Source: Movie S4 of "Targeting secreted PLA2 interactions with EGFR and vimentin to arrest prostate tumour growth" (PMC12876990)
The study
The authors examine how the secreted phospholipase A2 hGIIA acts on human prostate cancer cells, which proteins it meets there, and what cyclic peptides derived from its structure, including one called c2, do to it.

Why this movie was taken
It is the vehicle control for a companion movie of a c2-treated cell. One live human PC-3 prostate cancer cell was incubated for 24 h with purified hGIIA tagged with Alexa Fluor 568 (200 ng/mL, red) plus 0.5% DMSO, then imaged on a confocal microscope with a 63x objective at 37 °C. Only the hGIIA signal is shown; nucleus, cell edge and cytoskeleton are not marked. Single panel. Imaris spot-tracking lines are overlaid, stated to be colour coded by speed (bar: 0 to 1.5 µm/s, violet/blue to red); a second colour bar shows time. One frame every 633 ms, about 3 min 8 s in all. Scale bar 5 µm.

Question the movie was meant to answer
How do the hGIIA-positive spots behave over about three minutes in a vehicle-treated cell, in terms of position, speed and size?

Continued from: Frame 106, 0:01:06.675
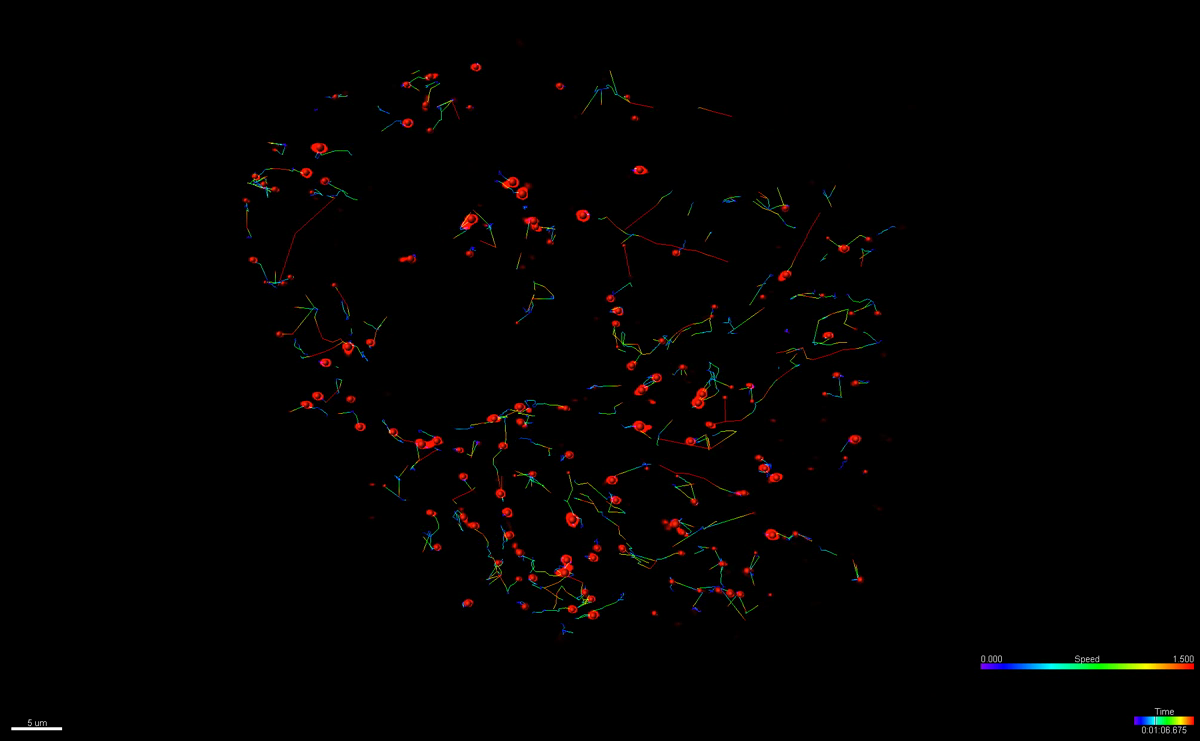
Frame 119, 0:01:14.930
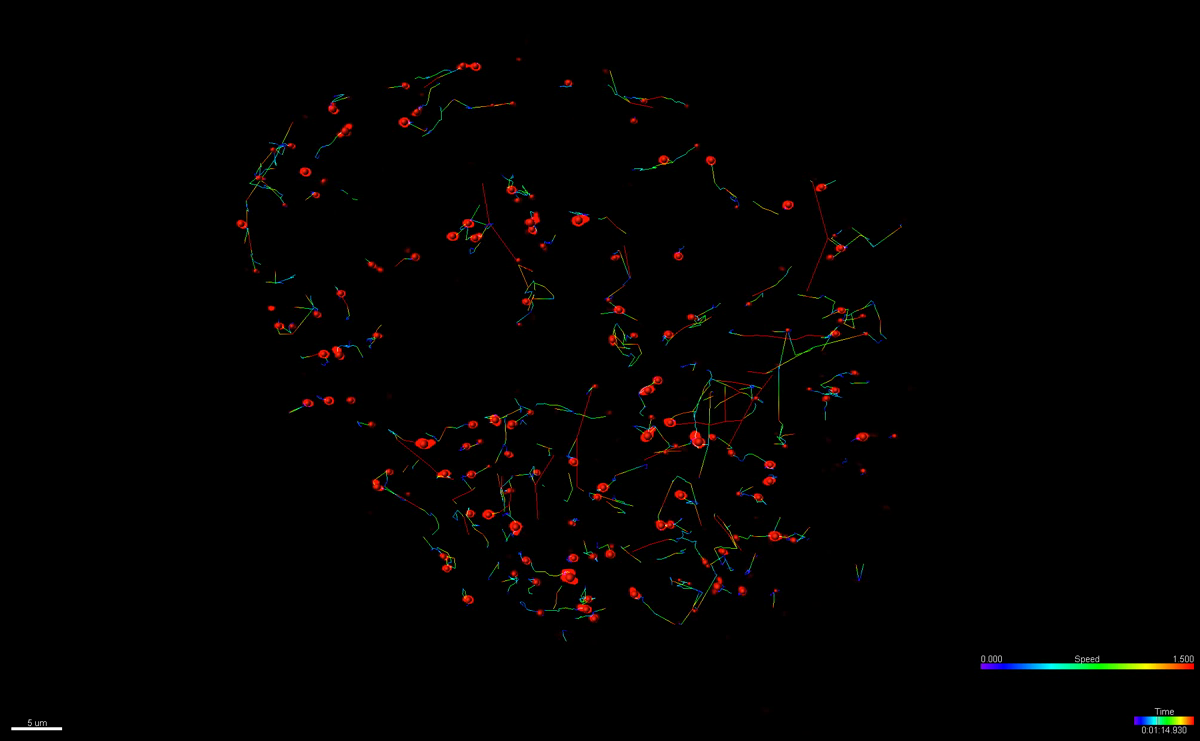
The PC-3 cell carries a docked pair of larger hGIIA carriers as one unit. The two that pivoted beside the sparse area's right flank travel together about 4 µm away from it in roughly 8 s (about 0.5 µm/s), which suits a physical link or shared motor path better than chance contact. They now overlap almost as one body, so fusion becomes possible here, but one lying above the other would look the same. A neighbouring large carrier approaches them, then resolves into two bodies and draws back, so it had only come close.

In the file toward the lower groups, the carrier that had come out from the edge drifts about 2 µm farther outward and covers its neighbour so fully that the two look like one round body for 1-2 s. They then separate and the file breaks up, which shows directly that an apparent merger here can be overlap. On the outer flank, the elongated carrier that had paused resumes and covers about 5 µm more inward in 4 s, a run, pause and second run in the same direction.

The straight-sided mesh on the right flank includes links of about 10 µm made within 1-2 s, too fast to count as transport.

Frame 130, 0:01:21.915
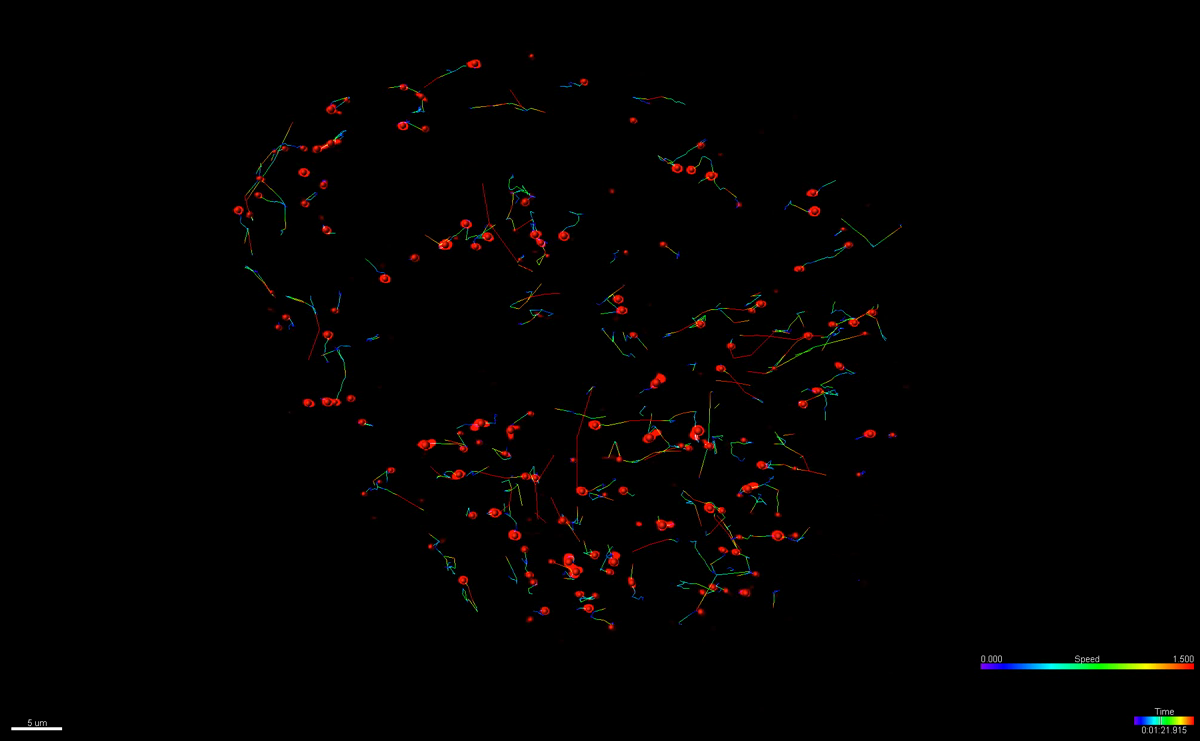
The PC-3 cell moves another large hGIIA carrier over a long distance, again along the lower edge of the sparse central area. Starting beside the docked pair, the carrier glides inward about 7-8 µm in 7 s, near 1 µm/s, and slows only at the end. Its gradual progress leaves a continuous track, so a sustained motor run on a microtubule is likely. This is the longest clear run of a larger carrier so far and supports the curved path proposed along this edge.

The docked pair has stopped travelling and shifts by less than about 1 µm. Several bodies separate briefly around it and close up again, which weakens the fusion reading in favour of stacking or crowding. Just above, two carriers close into an elongated body, but could merely overlap.

Toward the outer flank, a large carrier moves nearly 3 µm to a neighbour and stays beside it. The straight-sided mesh has mostly cleared, so its apparent speed reflected no lasting transport.

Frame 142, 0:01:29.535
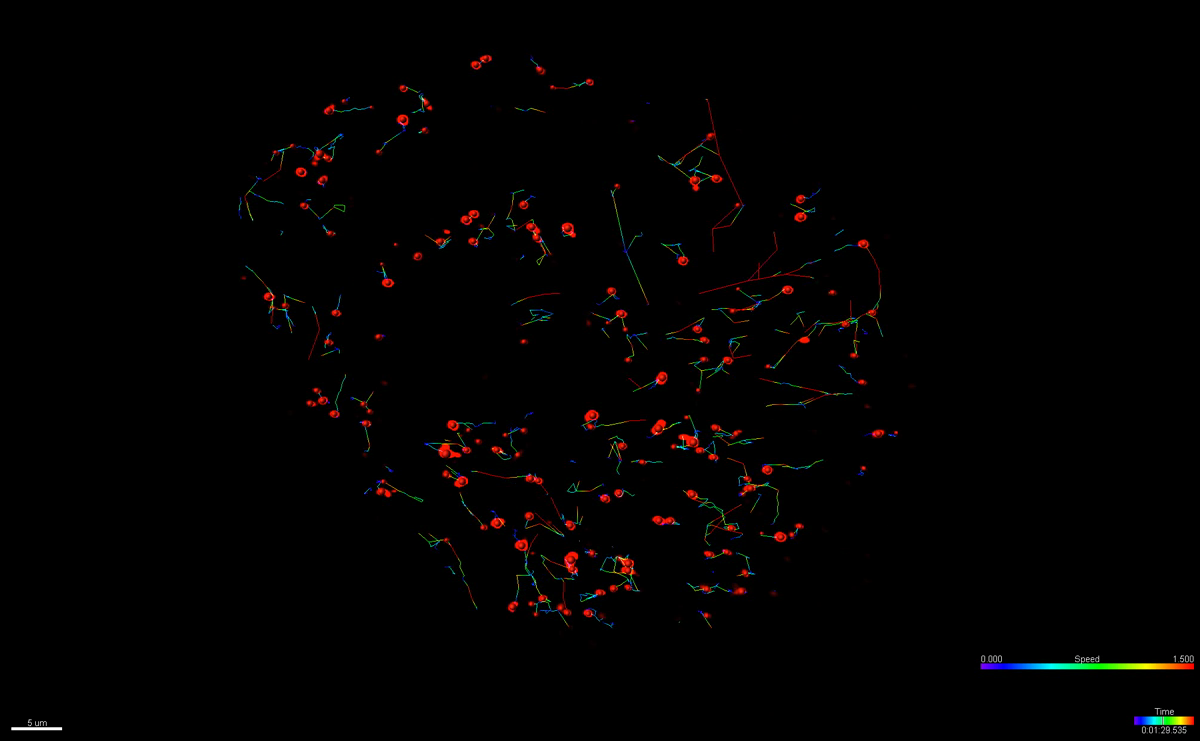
The PC-3 cell pauses the large carrier that had just made the long run: it now shifts by only about 1 µm in 7.6 s, so it has probably been tethered, or its motors have disengaged. Elsewhere, one large carrier on the outer flank covers nearly 2 µm in just over 1 s, then slows. At the left end of the sparse area's lower edge, a pair creeps inward by about 2 µm and joins neighbours in a clump.

Apparent carrier size also changes without a visible merger. One above the sparse area's right flank drifts about 2 µm and grows from a small spot to a large one, while one below shrinks as it moves a similar distance. Vertical movement through focus explains both more simply than fusion or loss of hGIIA. The elongated body now looks rounder, leaving fusion or stacking possible.

The new outer-flank arc joins spots that remain at both ends, so it is probably a false link.

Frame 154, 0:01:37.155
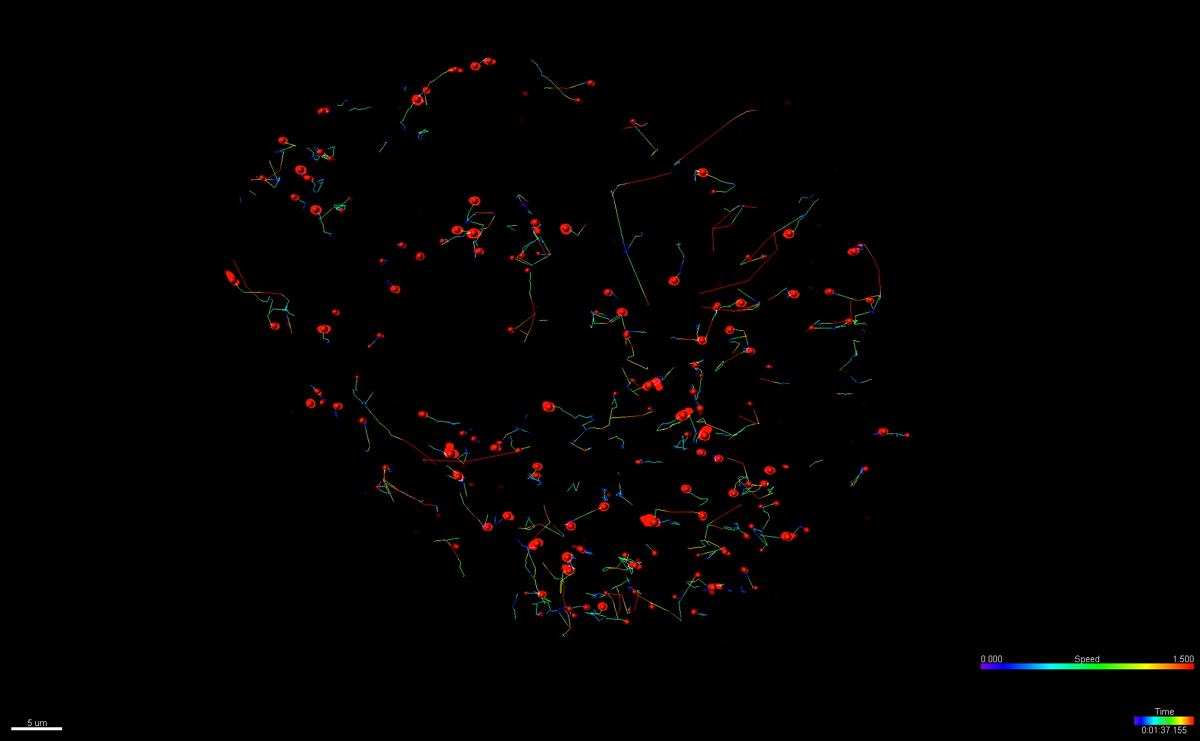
The PC-3 cell restarts the large carrier that had paused: it glides another 4 µm or so inward along the lower edge of the sparse central area, at a steady 0.5-0.6 µm/s. That is about half its earlier speed but in the same direction, so the pause was probably brief tethering or motor release rather than delivery to a final site. This adds support for a lasting path along the edge.

In the lower cell, two touching carriers close into one broad body within about 4 s and stay that way for about 5 s. This is a good fusion candidate, but stacking in depth would look the same.

A small carrier climbs about 3 µm in 5 s through the sparse area toward the spots above it. At the margin opposite the outer flank, another appears to move about 4 µm outward and now looks elongated, by stretching or by overlap with a neighbour.

The abrupt long lines at the upper right and left of the lower edge are probably false links.

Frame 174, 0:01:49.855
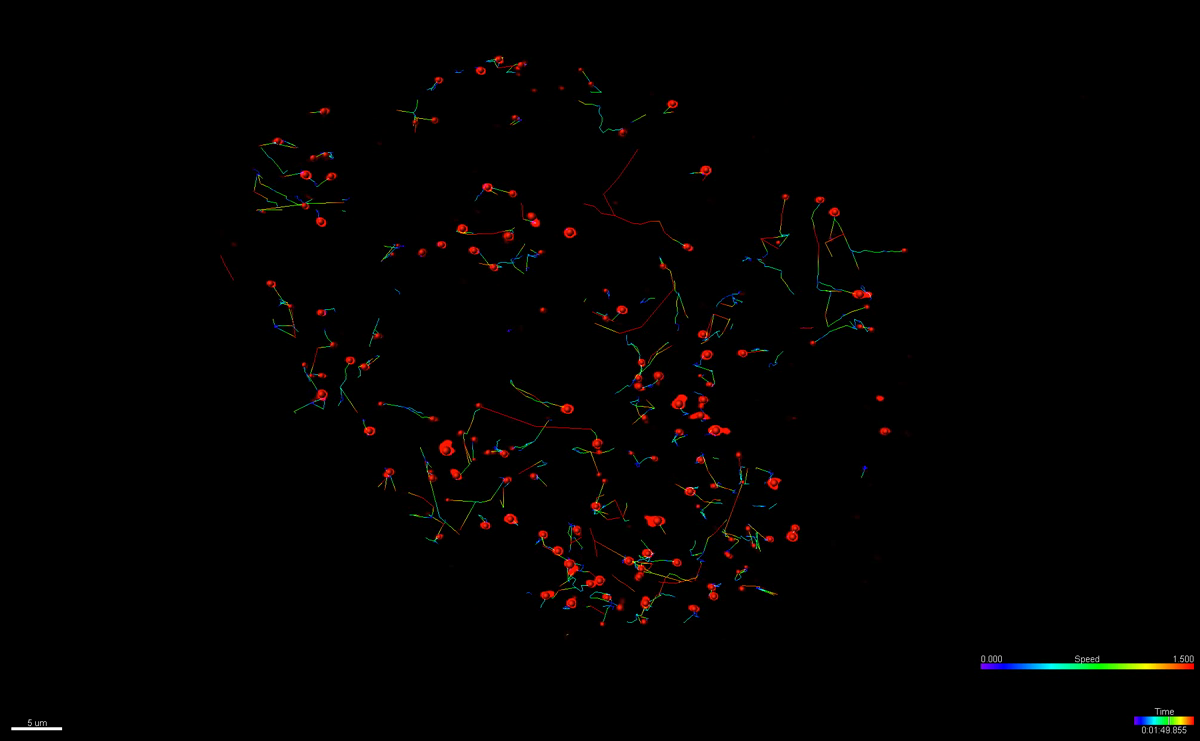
The PC-3 cell makes its longest clear run so far while it reverses another hGIIA carrier. Above the sparse central area, a carrier sets off outward toward the right and covers about 10 µm in 7-8 s, averaging 1.3 µm/s. It can be followed along a gently bending path and is still moving, so a sustained motor run is likely, with kinesin as the drive if plus ends lie outward.

Along the lower edge, the large carrier first goes about 4-5 µm farther inward in 5 s, looking smaller, pauses briefly, then returns almost 6 µm at roughly 1 µm/s and looks large again. Its continuous track suggests one carrier that changed focus while kinesin and dynein took turns on the same path, though a swap of neighbours is possible. Net displacement is only about 2 µm, so the inward runs were not simple one-way delivery.

Beside the right flank, carriers line up into a chain about 3 µm long, which later opens into separate bodies. A stretching, dividing tubule is possible; crowding is simpler. The elongated body above it now resolves into separate spots, weakening its fusion case.

The broad body in the lower cell persists another 12 s but stays lobed, so it fits docking as well as fusion. The abrupt line near the lower edge is probably a false link.

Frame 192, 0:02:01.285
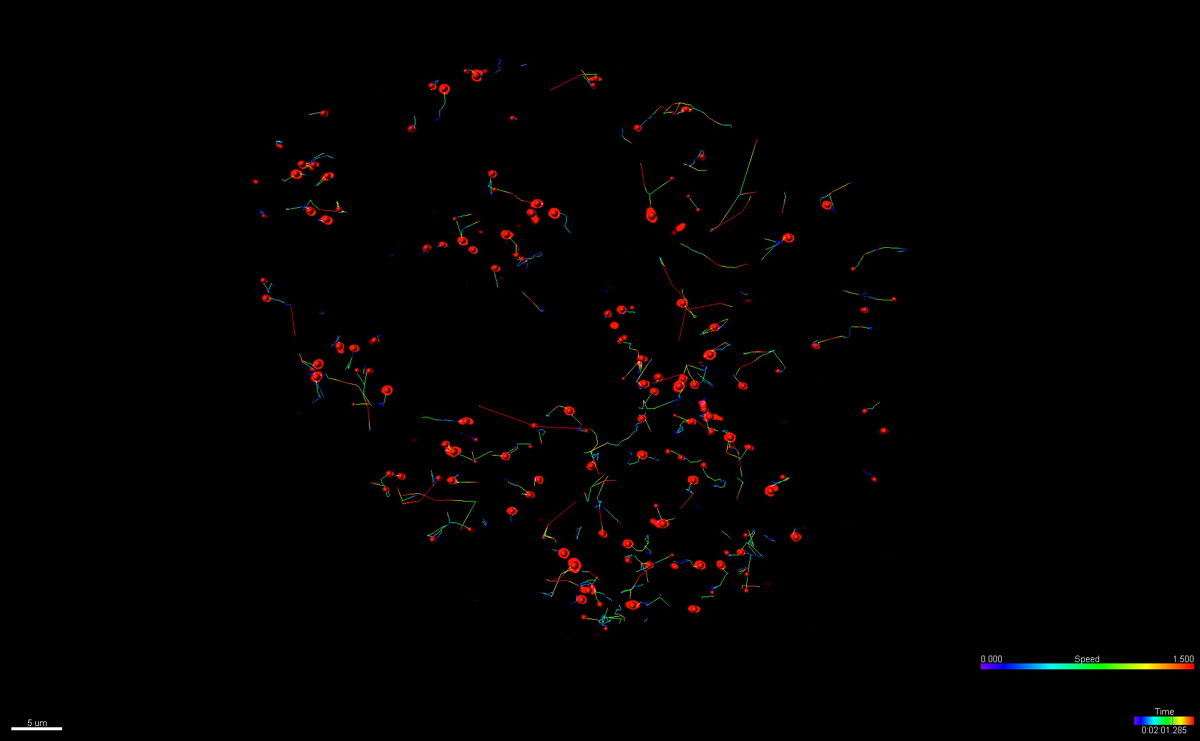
The PC-3 cell now parks the large hGIIA carrier that had shuttled along the lower edge of the sparse central area: it shifts by well under 1 µm in 11 s. Switching between long runs and a long pause suggests motor release or tethering, for example to vimentin, though no filament is marked. Beside it, another carrier leaves the same edge for the crowded right flank, covering about 5 µm at roughly 0.5 µm/s, while one at the left end creeps inward about 3 µm. Traffic here thus continues in more than one direction.

Above that flank, the carrier on the long outward run slows to near 1 µm/s, covers another 4-5 µm along its gently curved track and then fades, probably out of focus. Its whole run is about 15 µm in 13 s, which fits one motor type keeping hold. Late in the interval a large carrier in the upper outer region starts the opposite way, toward the right flank, and moves about 3 µm. The upper group tightens again as one member drifts about 2 µm toward the others.

The broad body in the lower cell has lasted nearly 30 s with lobes intact, which favours stable docking over full fusion. Several abrupt straight lines near the upper outer flank are probably false links.

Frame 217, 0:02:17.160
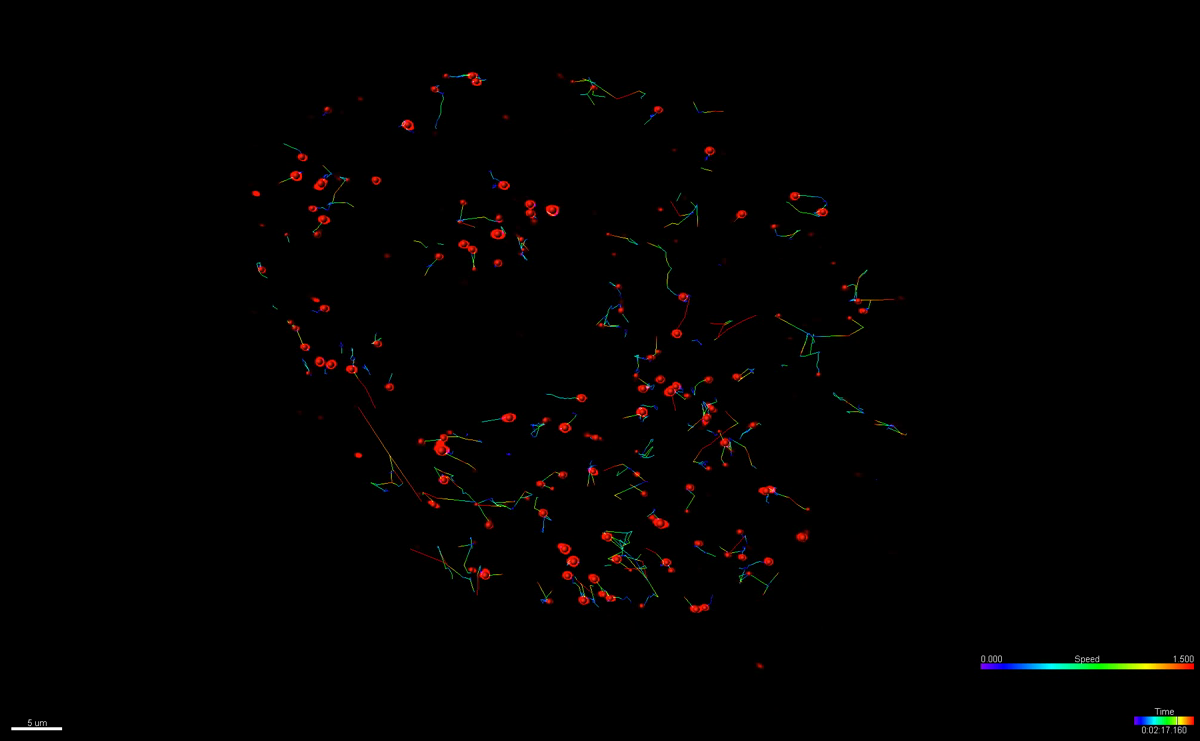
The PC-3 cell carries another large hGIIA carrier over a long route, from the upper outer region toward the crowded flank of the sparse central area. It covers about 8 µm more in 11-12 s, averaging 0.7 µm/s, and comes up against a neighbour. Within about 3 s the two part again, one moving on nearly 4 µm inward while the other stays, so this meeting was contact without fusion. The continuous winding track suggests motor transport over several microtubule segments, perhaps by dynein if minus ends lie centrally.

Along the sparse area's lower edge, the parked carrier rests about 8 s more, then steps only about 2 µm and stops, as a tethered organelle might when briefly freed. Others still pass along this edge: one from its left end advances about 4 µm toward the crowded flank, mostly early on, and a smaller one follows that direction at roughly 0.5 µm/s.

On the outer flank, two nearly overlapping carriers separate by about 3 µm, while the lobed body in the lower cell persists beyond 40 s. Overlap therefore remains poor evidence for fusion. The abrupt long line beside the opposite margin is probably a false link.

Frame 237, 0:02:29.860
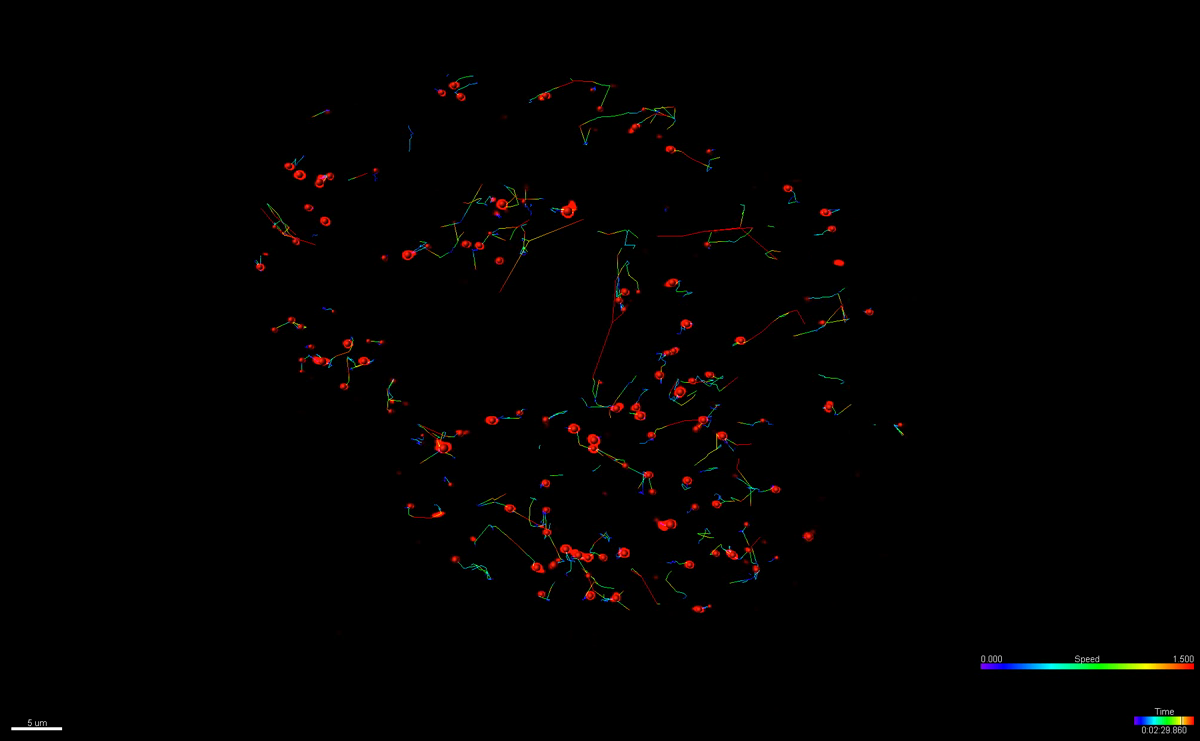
The PC-3 cell holds several recently transported hGIIA carriers nearly still while sending others inward. The large one that came from the upper outer region stays within about 1.5 µm and does not merge with its neighbour about 4 µm away, so arrival beside another carrier need not mean fusion. At the lower edge of the sparse area, a large carrier also holds its position; another appears next to it within about 2 s where only small spots had been, so entry into focus is likelier than growth.

From the outer flank, a carrier glides about 4 µm inward in roughly 4 s, then stalls, consistent with a short motor run followed by tethering. In the lower cell, several carriers bunch together, then open into a row about 6 µm long, again showing reversible contact. The lobed body has lasted almost a minute, which further favours stable docking.

A small carrier slows as it enters the crowded right flank; the straight, abrupt track leading there may be a false link.

